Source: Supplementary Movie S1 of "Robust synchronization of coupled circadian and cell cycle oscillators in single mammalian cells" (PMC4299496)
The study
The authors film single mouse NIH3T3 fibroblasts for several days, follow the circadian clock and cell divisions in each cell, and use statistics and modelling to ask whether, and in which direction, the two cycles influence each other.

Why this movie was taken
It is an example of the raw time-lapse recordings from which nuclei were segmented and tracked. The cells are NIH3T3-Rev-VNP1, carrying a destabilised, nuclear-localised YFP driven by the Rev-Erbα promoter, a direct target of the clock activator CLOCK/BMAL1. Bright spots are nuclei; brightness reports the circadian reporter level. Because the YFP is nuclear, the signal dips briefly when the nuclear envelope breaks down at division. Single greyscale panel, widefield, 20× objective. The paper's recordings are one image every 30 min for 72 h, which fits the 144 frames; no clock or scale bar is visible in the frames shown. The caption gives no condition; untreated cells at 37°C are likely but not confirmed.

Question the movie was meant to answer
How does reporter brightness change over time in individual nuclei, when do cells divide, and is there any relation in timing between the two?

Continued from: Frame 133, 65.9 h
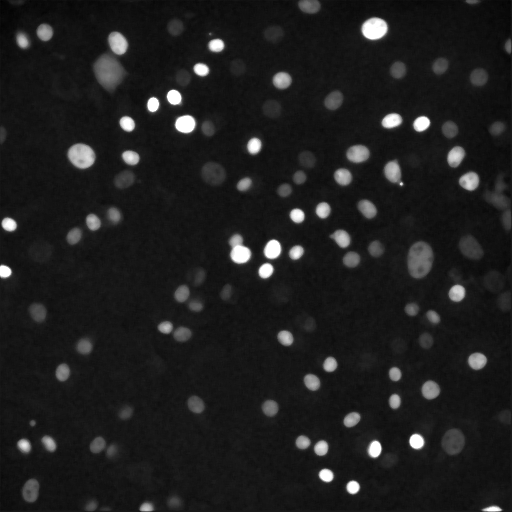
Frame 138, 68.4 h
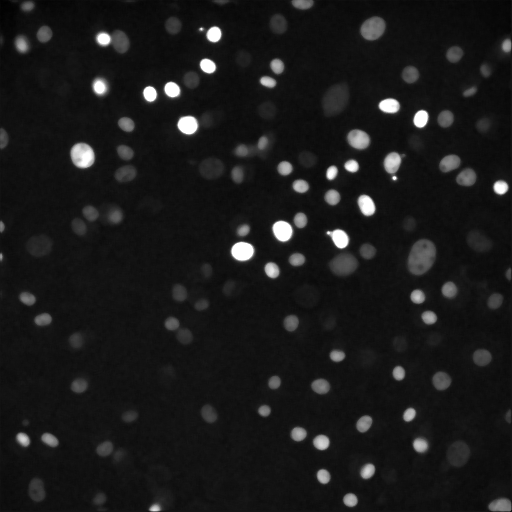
Division continues in these fibroblasts, mostly at low to intermediate Rev-Erbα reporter levels. Six cells complete mitosis, including the upper-left cell, whose daughters concentrate their inherited YFP into saturated nuclei. A central nucleus fades from near saturation over about 1.5 h with its envelope intact, releases YFP by 67.9 h and is separating into two hazy daughters at 68.4 h. Background fades as well, so only part of that dimming, perhaps a fifth of its signal, reflects a reporter decline before envelope breakdown; it divides well above its own trough. A dim upper cell and one right of centre have just become large and diffuse, probably early mitosis.

Elsewhere, a small right-hand pair and the large left-hand nucleus brighten without dividing, while the saturated upper-right nucleus and several lower-right nuclei fade. Rescaling cannot do both, so new synthesis and falling promoter activity in cells at different clock phases are likely. A pointed central nucleus brightens to saturation as its tip swells into a bead on a thin neck by 67.4 h, still joined to the nucleus, probably a nuclear bud. Division after a decline recurs, but direction remains open.

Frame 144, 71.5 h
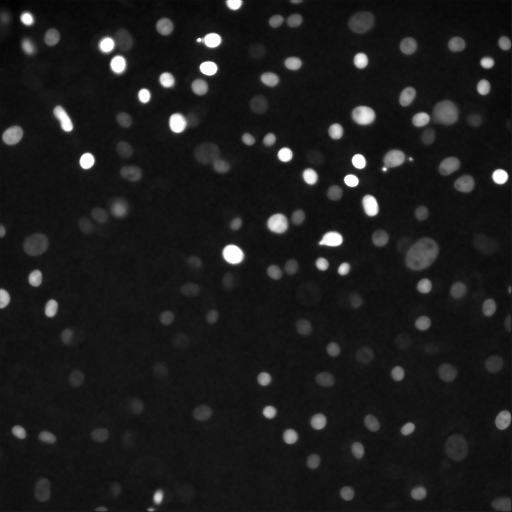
At least six of these fibroblasts complete mitosis, again across very different Rev-Erbα reporter levels. The large left-hand cell divides while bright: its YFP fills a long-tailed cell body by 68.9 h and is re-imported into two saturated nuclei by 70.0 h. The reporter rise noted there earlier therefore ended in mitosis, without a clear preceding decline.

The two dim, diffuse cells were indeed in mitosis. The upper cell's daughters, re-formed by 69.5 h, brighten until 71.5 h, too long for import alone, so new synthesis is likely. The central daughters change little. An interphase-like pair near the centre brightens as one saturated nucleus below it fades, so rescaling cannot explain both. The bead on the pointed nucleus draws back into its tip, so it was a nuclear bud, not a detached micronucleus.

An upper-right nucleus has just become large and dim, possibly starting mitosis. Over three days, rises and peaks often follow division by several hours, supporting coupled cycles; this recording alone cannot establish direction.

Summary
In each NIH3T3 fibroblast, CLOCK/BMAL1 periodically activates Rev-Erbα until PER/CRY shut it off; that negative feedback is known from other work. Destabilised nuclear YFP follows this promoter activity while the cells grow and divide. The population grew from 17 nuclei to well over 100 in 71.5 h, a doubling time near one day if net migration is small. Divisions ran throughout, with the largest bursts at about 39–43 and 58–63 h. At mitosis, envelope breakdown spread YFP through the cell and daughters re-imported it, usually within about an hour, without new transcription. Between divisions, intact nuclei rose and fell over hours. Most fell together in the first 4–6 h; later, neighbours often moved in opposite directions.

Several families could be followed from birth to division. Sisters born at 24–25.5 h were bright until about 31 h; the four divided at 40.4–43.4 h. Three pairs of daughters were brightest near 48–50 h, and five traced ones divided at 57.7–62.3 h. Upper sisters born by 35.2 h peaked near 41–43 h and divided at 53.6 and 55.2 h. The usual course was a peak roughly 3–8 h after birth, then a fall, then division at a low level 14–20 h after birth. The lower-right pair born by 40.3 h also fell only from about 45 h, but one born at 58.8 h faded within hours.

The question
The movie answers it partly. Reporter level rises and falls over hours in single nuclei, and most divisions can be timed to within about an hour. Timing is related: in traced lineages, one reporter peak fell in each cell cycle, and peaks recurred about 18–20 h apart. It is a tendency, not a rule, because bright cells also divided (before 9.2, at 39–40 and near 69 h) and some nuclei rose without a recent division. Saturation, YFP import and display rescaling blur peak times; rescaling alone raised apparent brightness about threefold between 50.6 and 53.6 h. Showing coupling needs quantified traces from many cells; its direction needs perturbing each cycle separately.

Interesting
1. The very large right-hand nucleus is the round daughter born near 9 h, followed to 71.5 h without dividing while it enlarged about fivefold in area. Its reporter peaked near 14 h and again between about 34 and 39 h, with a smaller rise after 48 h. So the reporter can cycle without mitosis, with a first interval of 20–25 h, perhaps longer than in dividing lineages. One cell is not proof. It may be polyploid or arrested. Test: DNA stain, a FUCCI reporter, and many non-dividing cells.

2. Specks beside daughters (26, 61.8 and 65.9 h), lobed nuclei and a nuclear bud suggest frequent chromosome missegregation, which could alter clock-gene or reporter dosage. Specks are clear; micronuclei are probable. Test: H2B-mCherry and lamin imaging, comparing clock traces in normal and micronucleated daughters.

3. Sisters often match, even far apart: those born at 24 h fell in step and divided two hours apart. Shared parental YFP explains early similarity; later matching could reflect inherited phase or stable expression differences between lineages. Confidence is moderate. Test: compare sister and unrelated-cell correlations over a full cycle, with a constitutive reporter at a matched locus.

